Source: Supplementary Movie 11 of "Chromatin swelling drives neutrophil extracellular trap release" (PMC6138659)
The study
The authors film human neutrophils, isolated from the blood of healthy donors, during NETosis, the process in which these cells release their own DNA as extracellular traps (NETs). They use fluorescence microscopy, atomic force microscopy and interference microscopy to study the physical side of the process.

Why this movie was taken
It is one of three movies that look at the interface between cell and substrate, each on a different surface. Here the surface is an ibidi treat substrate coated with poly-L-lysine (PLL). The cells are activated with 100 nM PMA, a chemical trigger of NETosis. The method is reflection interference contrast microscopy (RICM), in greyscale and without a fluorescent marker; grey levels come from interference of reflected light and, in general, dark areas are where the cell lies very close to the surface. Single panel. The printed clock (h:min) runs from 00:06 to 03:59, about 1 min per frame; its zero point is not stated. Scale bar 10 µm.

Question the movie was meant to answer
How does the contact between neutrophils and this coated surface change, if at all, over the hours after PMA is added?

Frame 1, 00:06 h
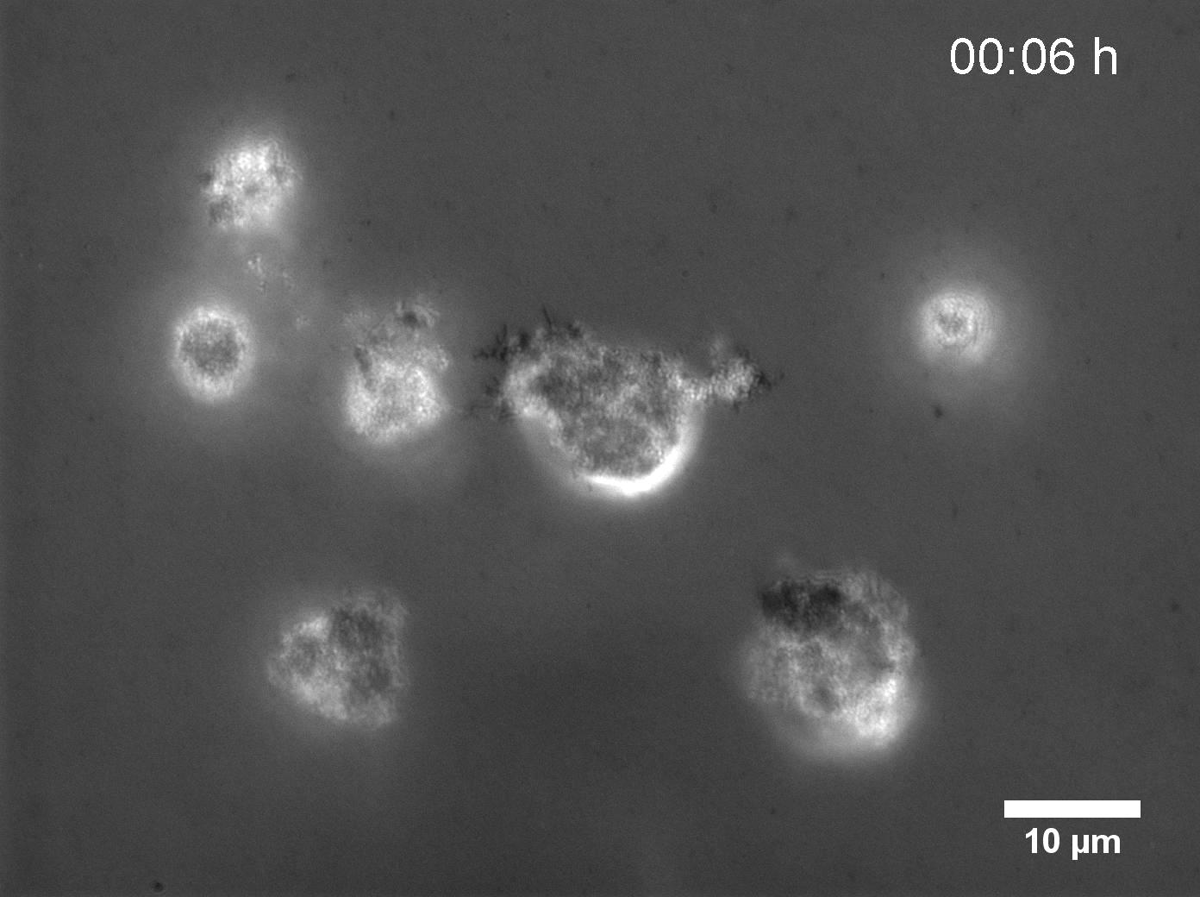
Seven human neutrophils rest on a poly-L-lysine-coated surface, and RICM reads the gap beneath each one. Normally, neutrophils attach to surfaces through integrins such as Mac-1, and actin polymerization pushes out lamellae that spread or crawl. Here the polycation can also hold their negatively charged surface electrostatically, without specific receptors. PMA directly activates protein kinase C, which is known to drive NADPH oxidase, degranulation and integrin activation. Over hours it leads to chromatin decondensation, cytoskeletal breakdown and membrane rupture. The movie asks whether adhesion is kept, strengthened or lost along that path; chromatin itself is unlabelled.

At this early clock time the cells are attached to very different degrees. The central cell has an uneven, mottled underside and puts out ragged extensions with dark tips that lie very close to the surface, probably actin-driven protrusions, while its opposite margin, outlined by a bright crescent, probably curves away from it. The large cell below and to its right has one compact dark patch at one edge, so its tight contact is local. The small round cell with concentric fringes has barely spread, as expected of a curved underside meeting the surface over a small area. No NET release can be identified. The clock's zero is unstated, so these differences could reflect landing time or early PMA activation.

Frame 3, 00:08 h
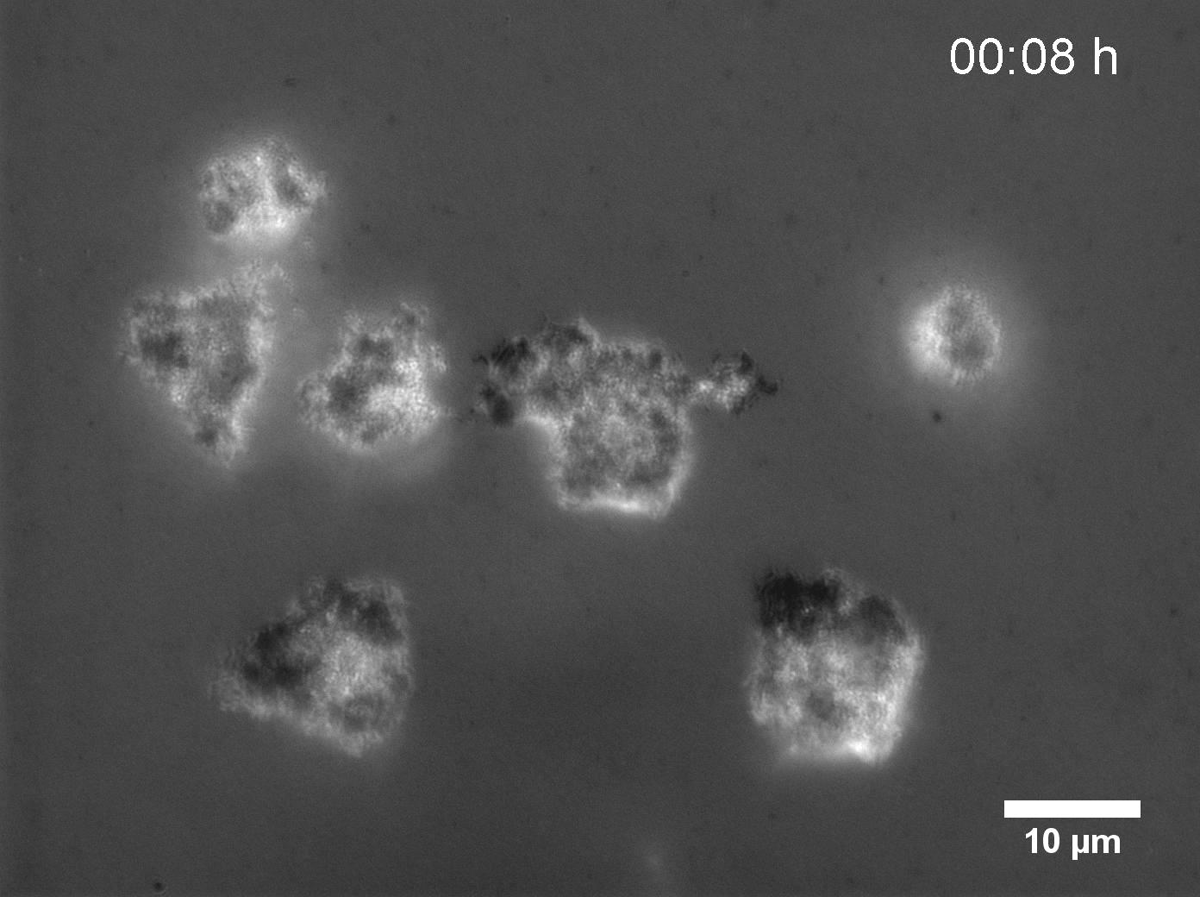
The neutrophils are actively spreading and tightening their hold on the surface, each on its own schedule. The round cell at the far left changes most: its footprint grows from about 6 µm across to an angular shape more than 10 µm long in two minutes. Such fast, uneven outgrowth suggests actin-driven lamellae, with polylysine probably helping to hold each newly laid patch of membrane.

The central cell has brought its overhanging side down. Mottled contact now reaches a straight edge where the bright crescent was, supporting the idea that this margin curved away. Its dark tips have stayed in place, some merging into compact patches, as anchored protrusions would. The two lower cells gain darker, larger close-contact zones along one margin, so their adhesion is strengthening locally.

The small fringed cell has replaced its rings with a mottled footprint, so it too has begun to attach. Staggered landing therefore probably explains part of the earlier variety, though PMA-driven integrin activation could be accelerating the spreading.

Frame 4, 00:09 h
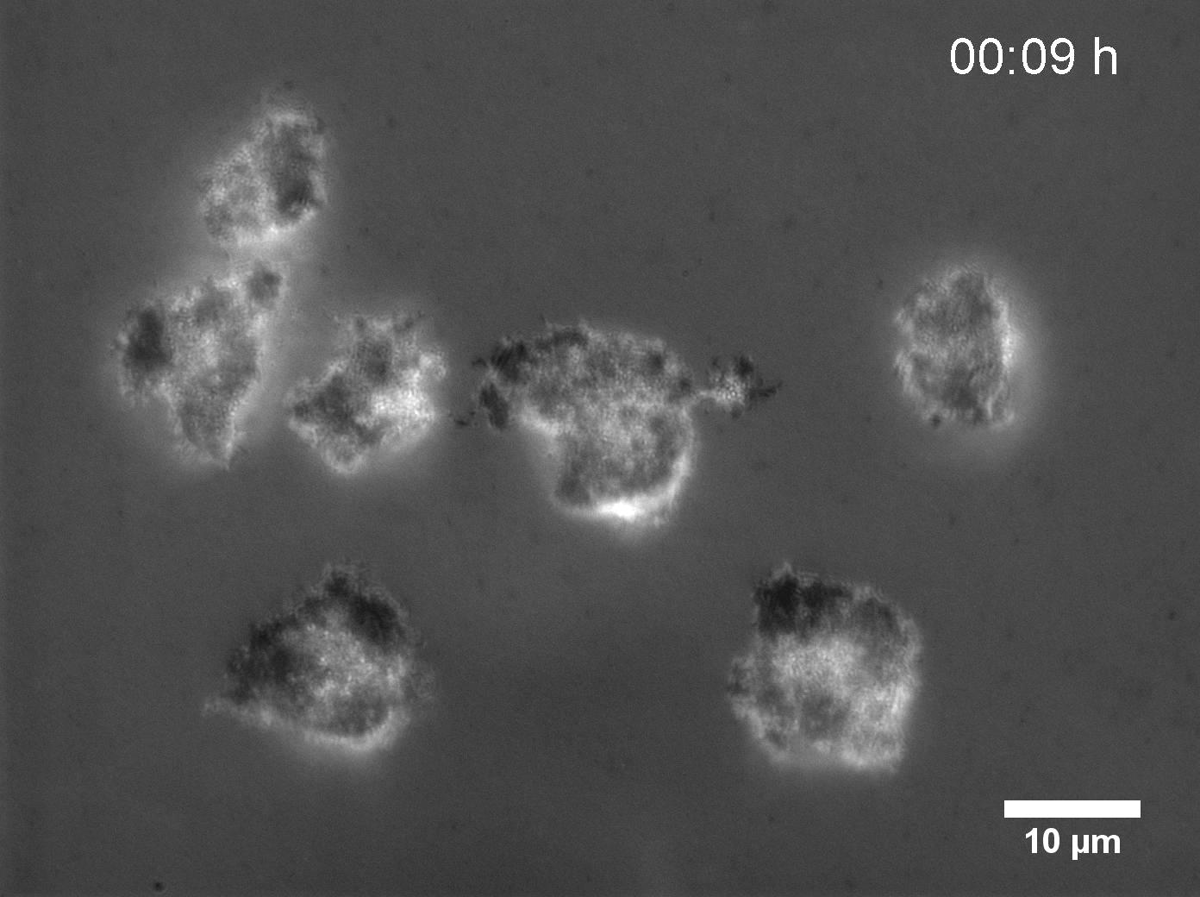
The late-attaching neutrophil at the far right is now in its fast spreading phase. In about a minute its small footprint, roughly 7 µm across, becomes an irregular oval about 9 by 12 µm. Its underside stays mottled grey with only small dark spots, so area is growing ahead of close contact; actin-driven protrusion probably lays membrane down first and adhesion tightens later.

The already attached cells mostly remodel. The uppermost cell extends about 3 µm away from its neighbour, while the far-left cell concentrates close contact into a darker patch at its outer edge and a new spot at its upper tip. The lower-right cell keeps its dark patch in place but pushes out a ragged lobe beside it, so an anchored region does not stop protrusion elsewhere.

The central cell's lower margin is again rounded with a bright crescent, so the lowering I described there was at best partial or temporary.

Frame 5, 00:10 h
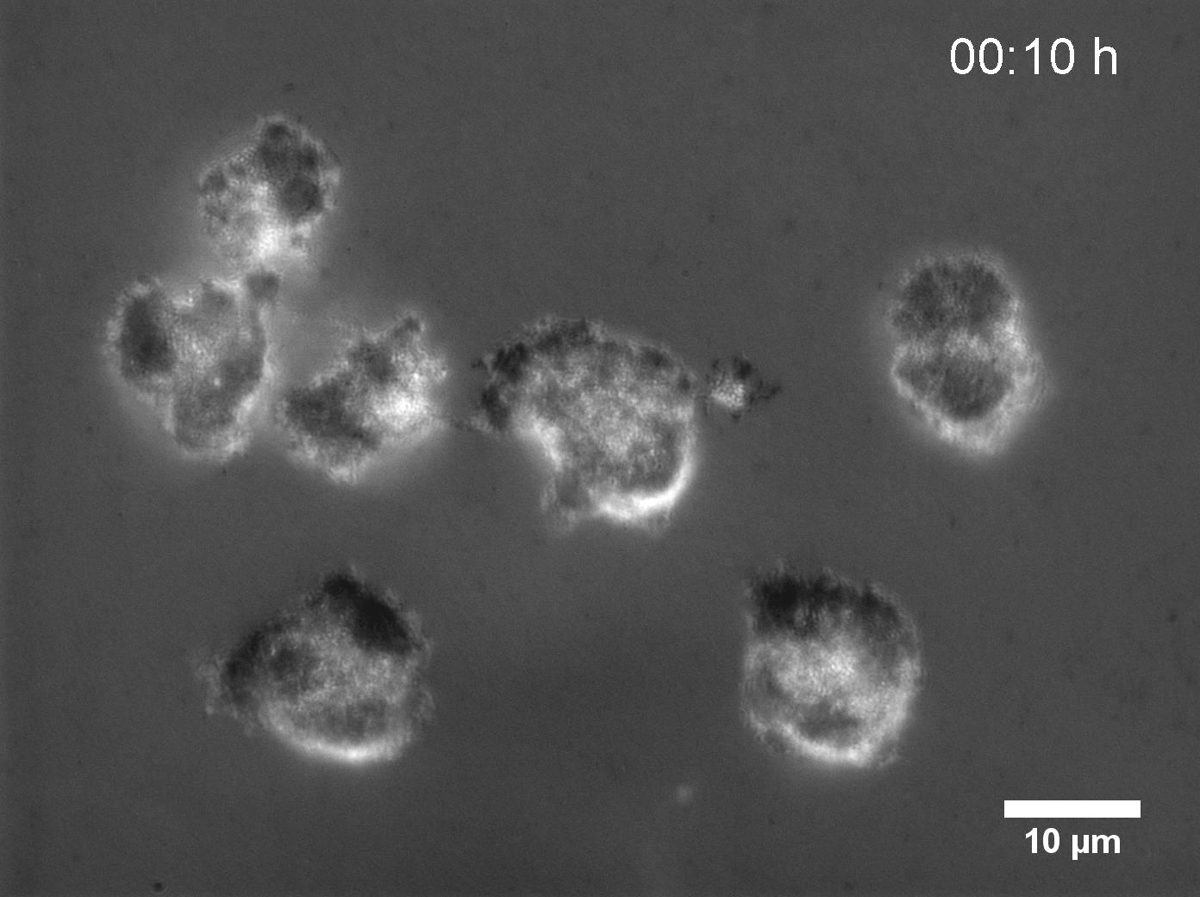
The neutrophils are now turning laid-down membrane into close contact, and the far-right cell shows it best. Its footprint grows to about 11 by 15 µm, and its evenly mottled underside resolves into two darker zones separated by a brighter, less closely apposed band. This fits the earlier idea that spreading comes first and adhesion tightens within a minute or so, probably as actin flattens the membrane and polylysine, perhaps with integrins, holds it down.

The two lower cells are becoming more polarized: close contact broadens or deepens along one margin, while a bright crescent at the opposite margin suggests membrane curving away. The lower-right cell's ragged lobe has been largely drawn in, so that protrusion was transient.

The central cell's outlying tip stays anchored, but its bridge to the body has almost vanished from the contact plane. The bridge may have thinned, lifted or broken; RICM cannot tell which. That the tip stays put suggests local adhesion resists the body's pull.

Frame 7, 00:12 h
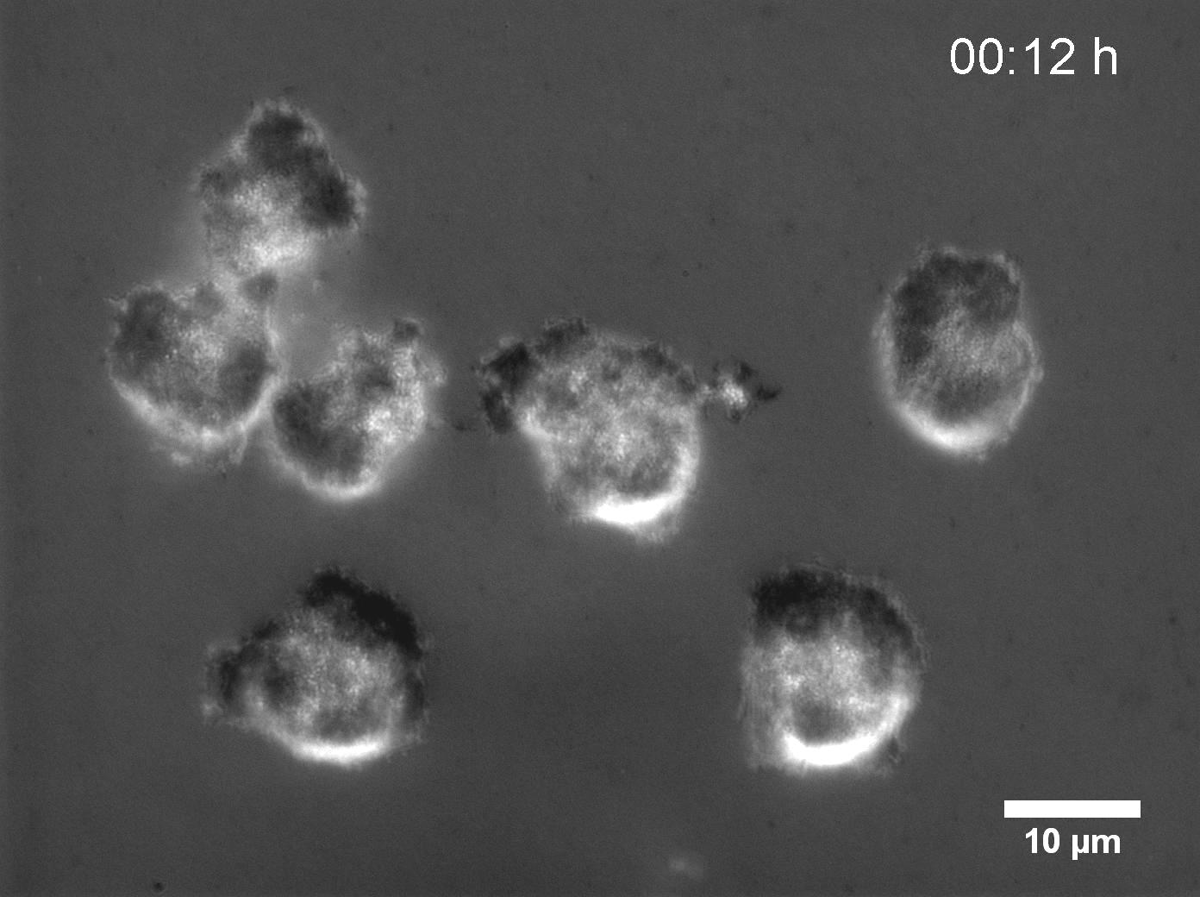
The neutrophils are shifting from fast outgrowth to consolidating footprints they already hold. The far-right cell stays near 11 by 15 µm, but the bright band across its underside has faded as its two contact zones merge, so tightening continues after spreading has slowed. The two lower cells extend close contact along the margin as dark arcs, while the uppermost cell still advances by about 2 µm, with tight contact following its new edge.

The far-left and central cells lose ragged lower lobes and become rounder there, perhaps as actomyosin tension draws in weakly held membrane. The central cell's outlying tip again shows a link to the body, so its bridge probably thinned or lifted rather than broke.

Most cells now have a bright crescent on the same side. Oblique illumination could produce or exaggerate that shared direction, so my earlier polarity reading for the lower cells needs caution; their dark contact arcs are firmer evidence of uneven adhesion.

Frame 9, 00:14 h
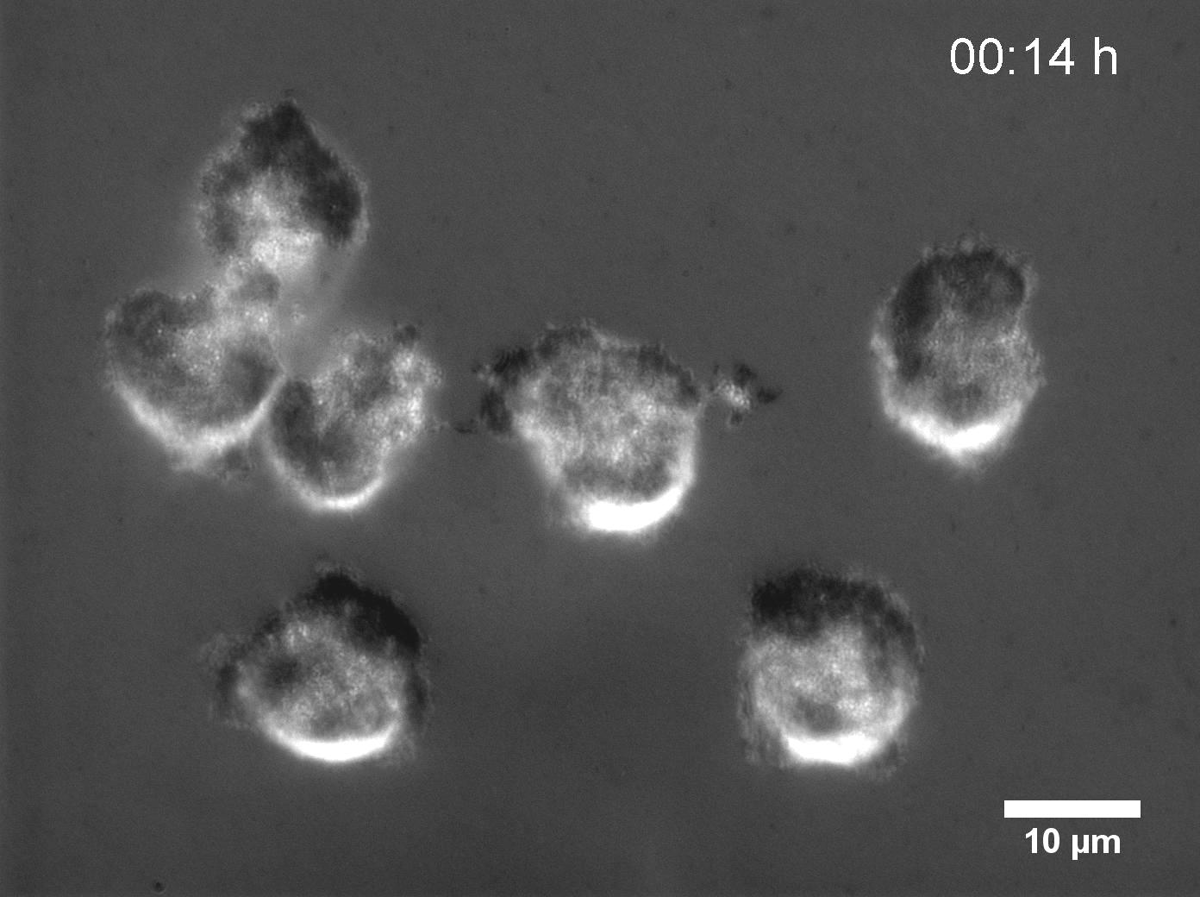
The neutrophils now redistribute contact within nearly constant footprints, strengthening it on one side and loosening it on the other. The uppermost cell joins its separate contact patches into a continuous dark band along its outer margin, which tapers to a point, while the region facing its neighbours stays bright. The lower-right cell keeps its dense contact cap, so this adhesion is stable over minutes.

Secondary attachments are weakening. The lower-left cell's side patch lightens to a faint fringe, and the central cell's dark side extension thins and breaks up, perhaps as cortical tension or actin turnover lifts the membrane slightly. Its outlying tip stays anchored by a thin link, so a tether can outlast the loss of broader contact.

The far-right cell also becomes lopsided: contact persists at its upper end but brightens toward the opposite end, so the merging I described at 00:12 was not lasting consolidation. No detachment or NET release is visible.

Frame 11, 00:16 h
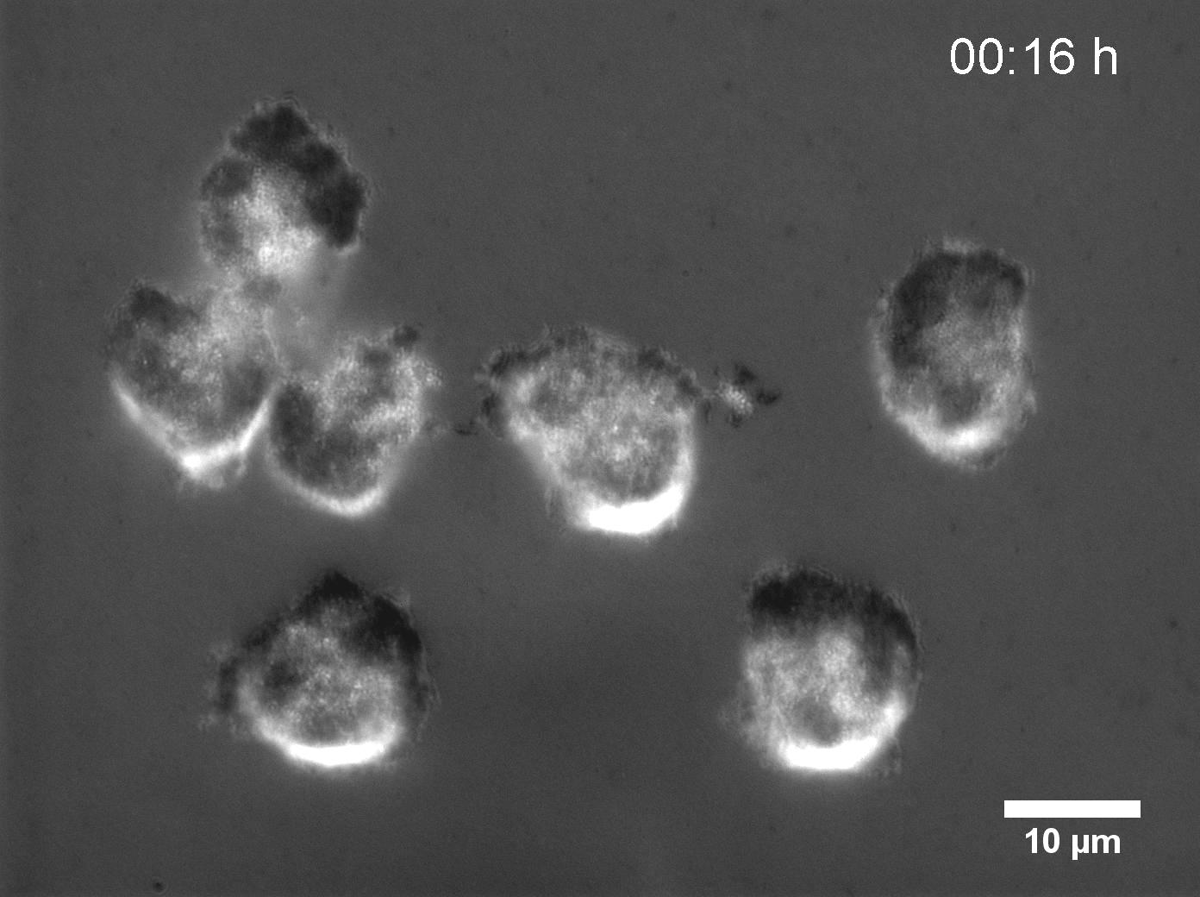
The neutrophils keep nearly constant footprints while close contact turns over inside them, so at this stage adhesion is a dynamic balance rather than steady strengthening. The uppermost cell shows this best: its smooth, tapering contact band has become a row of rounded, scalloped dark lobes along the same outer margin. Small, locally driven actin protrusions that adhere separately could produce this, though uneven lifting of the membrane between them would look similar.

The lower-left cell's dense cap has become patchier at its outer edge, yet its opposite flank again carries a thin dark rim, so the weakening I noted there at 00:14 did not last. The central cell's side extension continues to shrink, while its outlying tip remains anchored. The far-left cell's lower margin changes from rounded to angular, probably as cortical tension pulls against points still held by the surface.

No cell detaches, and no NET release can be identified.

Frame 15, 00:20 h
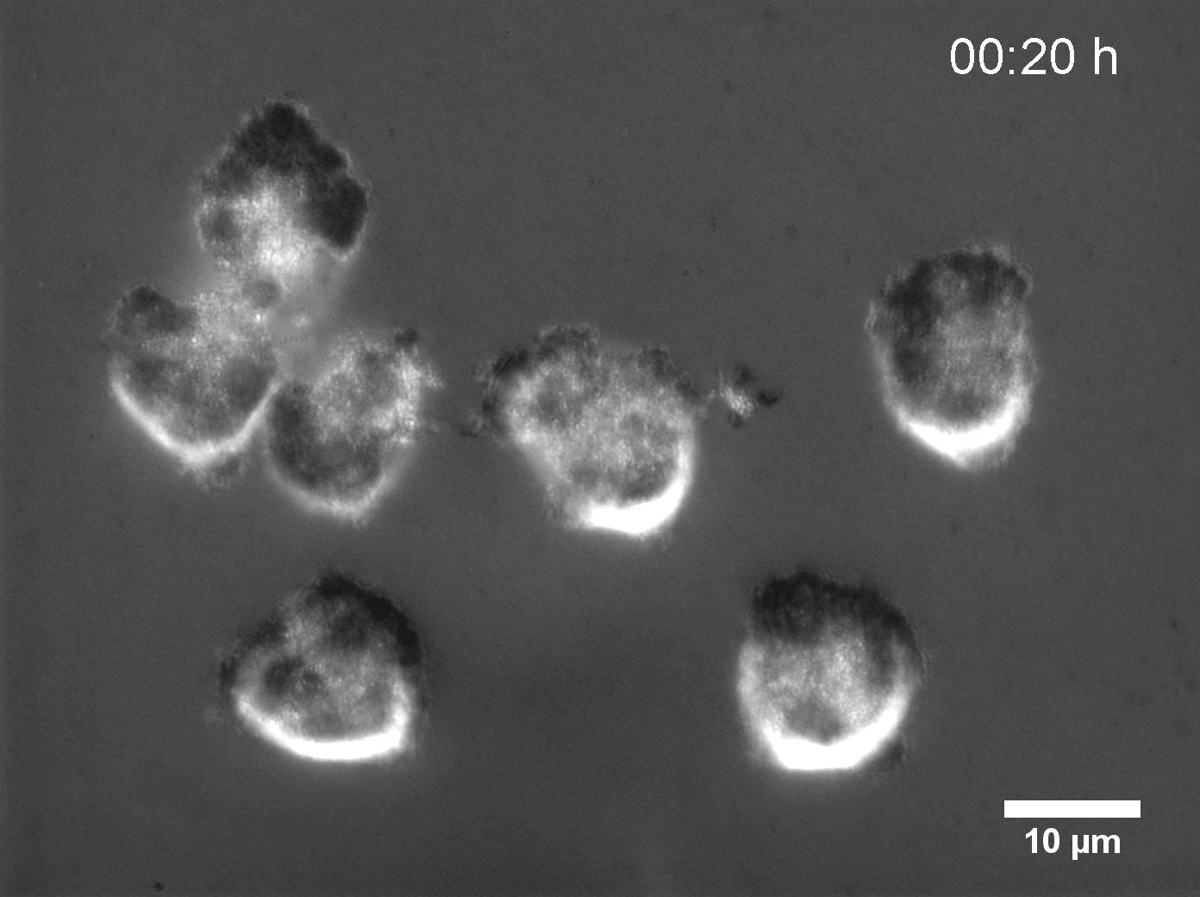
The neutrophils are withdrawing weakly held edges while keeping their main contact zones, so the undersides become rounder on one side and stay anchored on the other. The lower-right cell shows this best: around 00:17 it puts out a thin, fringed veil from its flank, probably an actin-driven ruffle hovering above the surface, but the veil is gone within about two minutes. The flank then becomes smooth and its bright crescent extends along it, while the dense contact cap persists. Cortical actomyosin tension probably draws in membrane that has failed to adhere.

The far-right cell similarly loses a small lower lobe as its crescent thickens, and the lower-left cell pulls in its ragged flank. Oblique light may set the crescents' shared direction, but their uneven growth between cells supports real lifting or rounding of these margins.

The uppermost cell's contact band persists, and the central cell's outlying tip remains fixed. No cell detaches.

